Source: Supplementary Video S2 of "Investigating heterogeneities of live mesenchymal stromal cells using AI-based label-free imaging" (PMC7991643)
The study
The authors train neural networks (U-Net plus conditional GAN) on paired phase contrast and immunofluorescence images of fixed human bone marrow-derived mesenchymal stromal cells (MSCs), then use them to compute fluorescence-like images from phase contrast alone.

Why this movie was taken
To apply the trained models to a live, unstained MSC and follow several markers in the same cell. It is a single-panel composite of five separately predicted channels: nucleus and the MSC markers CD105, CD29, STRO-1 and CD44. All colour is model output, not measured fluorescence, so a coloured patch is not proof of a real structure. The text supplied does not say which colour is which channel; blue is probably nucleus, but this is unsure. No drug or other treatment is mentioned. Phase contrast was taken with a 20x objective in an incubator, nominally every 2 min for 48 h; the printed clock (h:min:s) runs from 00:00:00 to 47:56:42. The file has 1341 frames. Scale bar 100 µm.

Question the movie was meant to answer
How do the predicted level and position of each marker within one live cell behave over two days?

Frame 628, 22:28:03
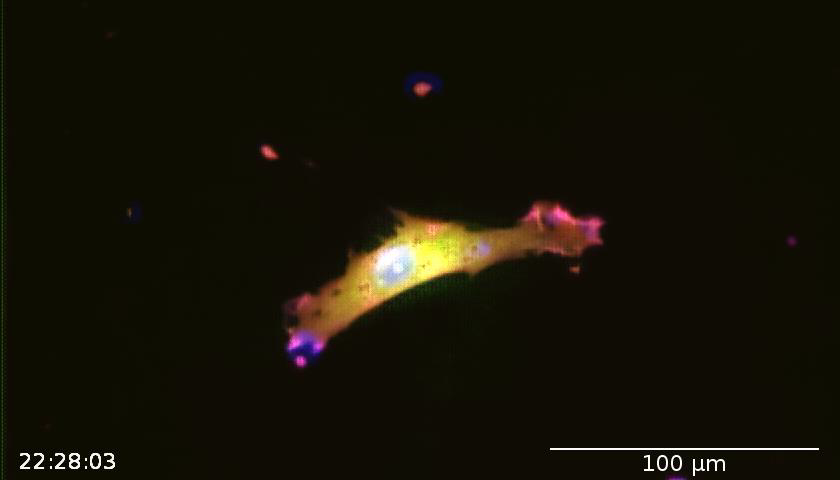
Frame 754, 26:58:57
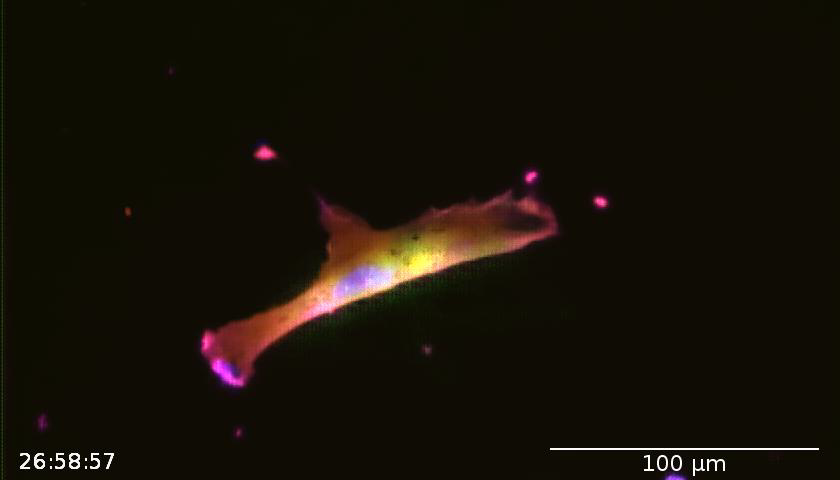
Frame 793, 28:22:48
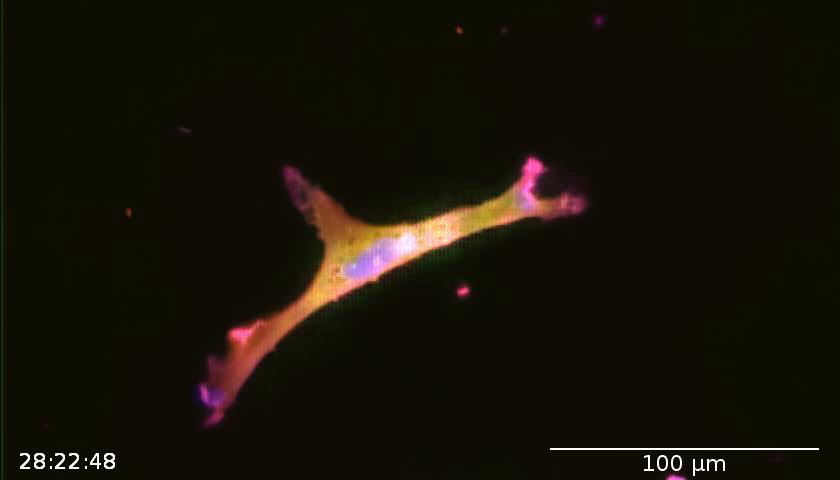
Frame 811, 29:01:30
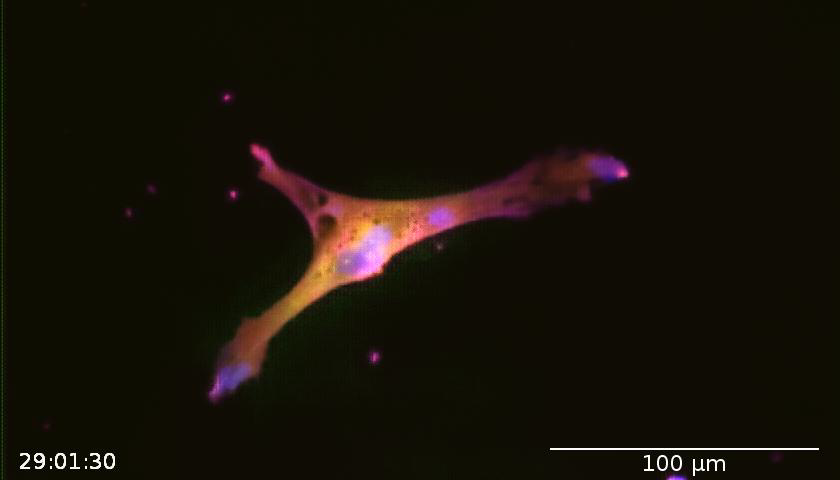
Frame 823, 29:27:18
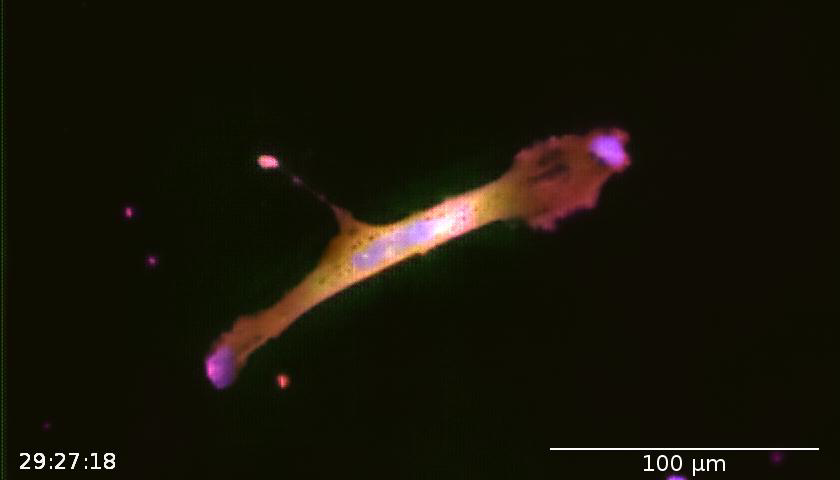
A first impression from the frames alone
Lost arms regrow along their old paths, and the flank arm repeatedly returns to a fragment left on the substrate. Frames: the flank arm parted from a fragment near 22:08. An arm pointed back at that site at 23:13, a thread pointed there at 26:33, and it rejoined by 27:24. It was linked by a beaded thread at 29:27 and regrew toward the site by 31:55. A substrate speck nearby stays put over these hours, so the return is not stage drift. The near pole likewise collapsed at 30:25 and reappeared from its torn margin within 13 minutes. Inference: surviving membrane tethers, residual integrin adhesions or deposited matrix act as short-term spatial memory. Known from other work: retraction fibres can keep adhesions after a cell edge withdraws. Chance reuse of favoured directions is not excluded in one cell.

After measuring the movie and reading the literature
One cell arm regrows along leftover threads
In one stem cell, an arm that was pulled in left beaded remnants stuck to the dish and grew back to them five times in about eight hours, but across the whole film old ground draws the cell for about two hours at most, and in a companion film many such threads are simply abandoned.

What cannot be settled comes first. The claim that a leftover thread steers regrowth needs the thread cut or removed, a label for adhesions, and many cells. None of these can be done on these files. One test that could be run went partly against the claim.

The observation is mostly real. One mesenchymal stromal cell sheds a fragment from its flank arm at frame 622. The arm reaches back, runs a beaded process through the spot by 664, and withdraws, leaving two beads that persist for about 2.4 h. It regrows through the beads at 742 and re-contacts the first site five times, at 763, 772, 796, 832 and 856. Stage drift is excluded. A pole that vanished at 850 came back within about 13 min inside its old outline. These are five dependent contacts of one arm, and one pole, in one cell.

One stated step is wrong: by 31:55 the arm pointed at about 176 degrees, not 139, and never came nearer than 12.9 µm to the site after frame 865. The residue had gone by 862. This fits a role for the residue, but it is one event, and the cell contracted and changed axis then.

The aim is loose: neighbours within about 15 degrees were contacted as often. Over 12-48 h, newly covered ground shows no clear preference for recently left ground within 6 µm. Between 6 and 24 µm ground left 0.5-2 h ago is favoured about two- to sixfold, also without the flank region, but ground left 2-6 h ago is not favoured at all. A memory lasting many hours is therefore not supported; repeated cycling of an arm on a fixed axis would give much the same pattern.

Video S1, with real phase contrast, shows that the mechanism is possible. A moving cell stays tied to its trail by a fibre the colour prediction largely misses, and later thickens an arm on it. A daughter of an apparent division rebuilds a tail on its fibre, and a rounded cell re-extends on another. Yet at least five other trails were left unused for hours.

My reading, inferred, is that this arm mostly refilled a retained retraction fibre, with help from a persistent cell corner. Figs 4, 5 and S14 cannot show it. MSC retraction fibres (PMC9926842) and respreading along fibres after division (PMC7614879) are known. What remains new is one interphase arm reusing its own remnants five times: a modest case of a known kind.

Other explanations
1) Persistent cell corner or arm axis with quick extend-retract cycles. For: arm at 142-143 degrees before, 138-146 in later regrowths; bias lasts under 2 h and is seen mainly at arm-length distances, as arm cycling alone would give; unused trails in S1. Against: regrowth through fixed beads, returns stop when residue is gone, S1 arm bends along a curved fibre. About 28% as main cause; it probably contributes. The pixel test does not separate it from fibre refilling.
2) Deposited matrix without membrane. For: known in MDCK (PMC8257581). Against: ground left 2-6 h ago is not favoured; no return after residue is lost. About 5%.
3) Chance. Against: 5 contacts against 0 in most other free directions; dependent events in one cell. About 5%.
4) Drift, splice or model artefact. Against: speck stable, no repeated kept frames (minimum difference 1.37), S1 phase contrast shows real fibres. About 2%; apparent gaps may still be prediction dropouts.

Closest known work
Nearest by structure and cell: PMC9926842 (passages opened): human bone marrow MSCs leave retraction fibres and migrasomes after membrane retraction, with CD44 and CD105. Differs: passages read do not test reuse by the parent cell.
Nearest by logic: PMC7614879 (passages opened): daughters respread along retraction fibres into the mother's footprint, and lose it when fibres are severed. Differs: mitotic exit. S1 appears to show this case.
PMC8257581 (passages opened): MDCK cells return over long-lived footprints; whole-cell, deposited fibronectin/laminin. The S2 bias here is far shorter.
PMC10431708 (passages opened): fibroblast membrane tracks guide, and are erased by, cancer cells; a different cell reads them.
PMC4167701 (abstract only): edge cycles mature filopodial adhesions.
Left as new: one interphase MSC arm re-contacting its own remnants five times, then not again after they vanish.

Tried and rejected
Wrong box for the site plot, discarded (third panel). Wrong speck position, redone (293 of 447 frames). Hidden thread between S2 beads by averaging: inconclusive, bead light smears in. Near pole by connected body only missed the tip at 850-856; redone on all signal. S1 fibre coverage: an 8 px shift still scores up to 0.41. First residue inventory was swamped by a bright image border and its output cut; redone without the border. A general multi-hour memory was tested and rejected.

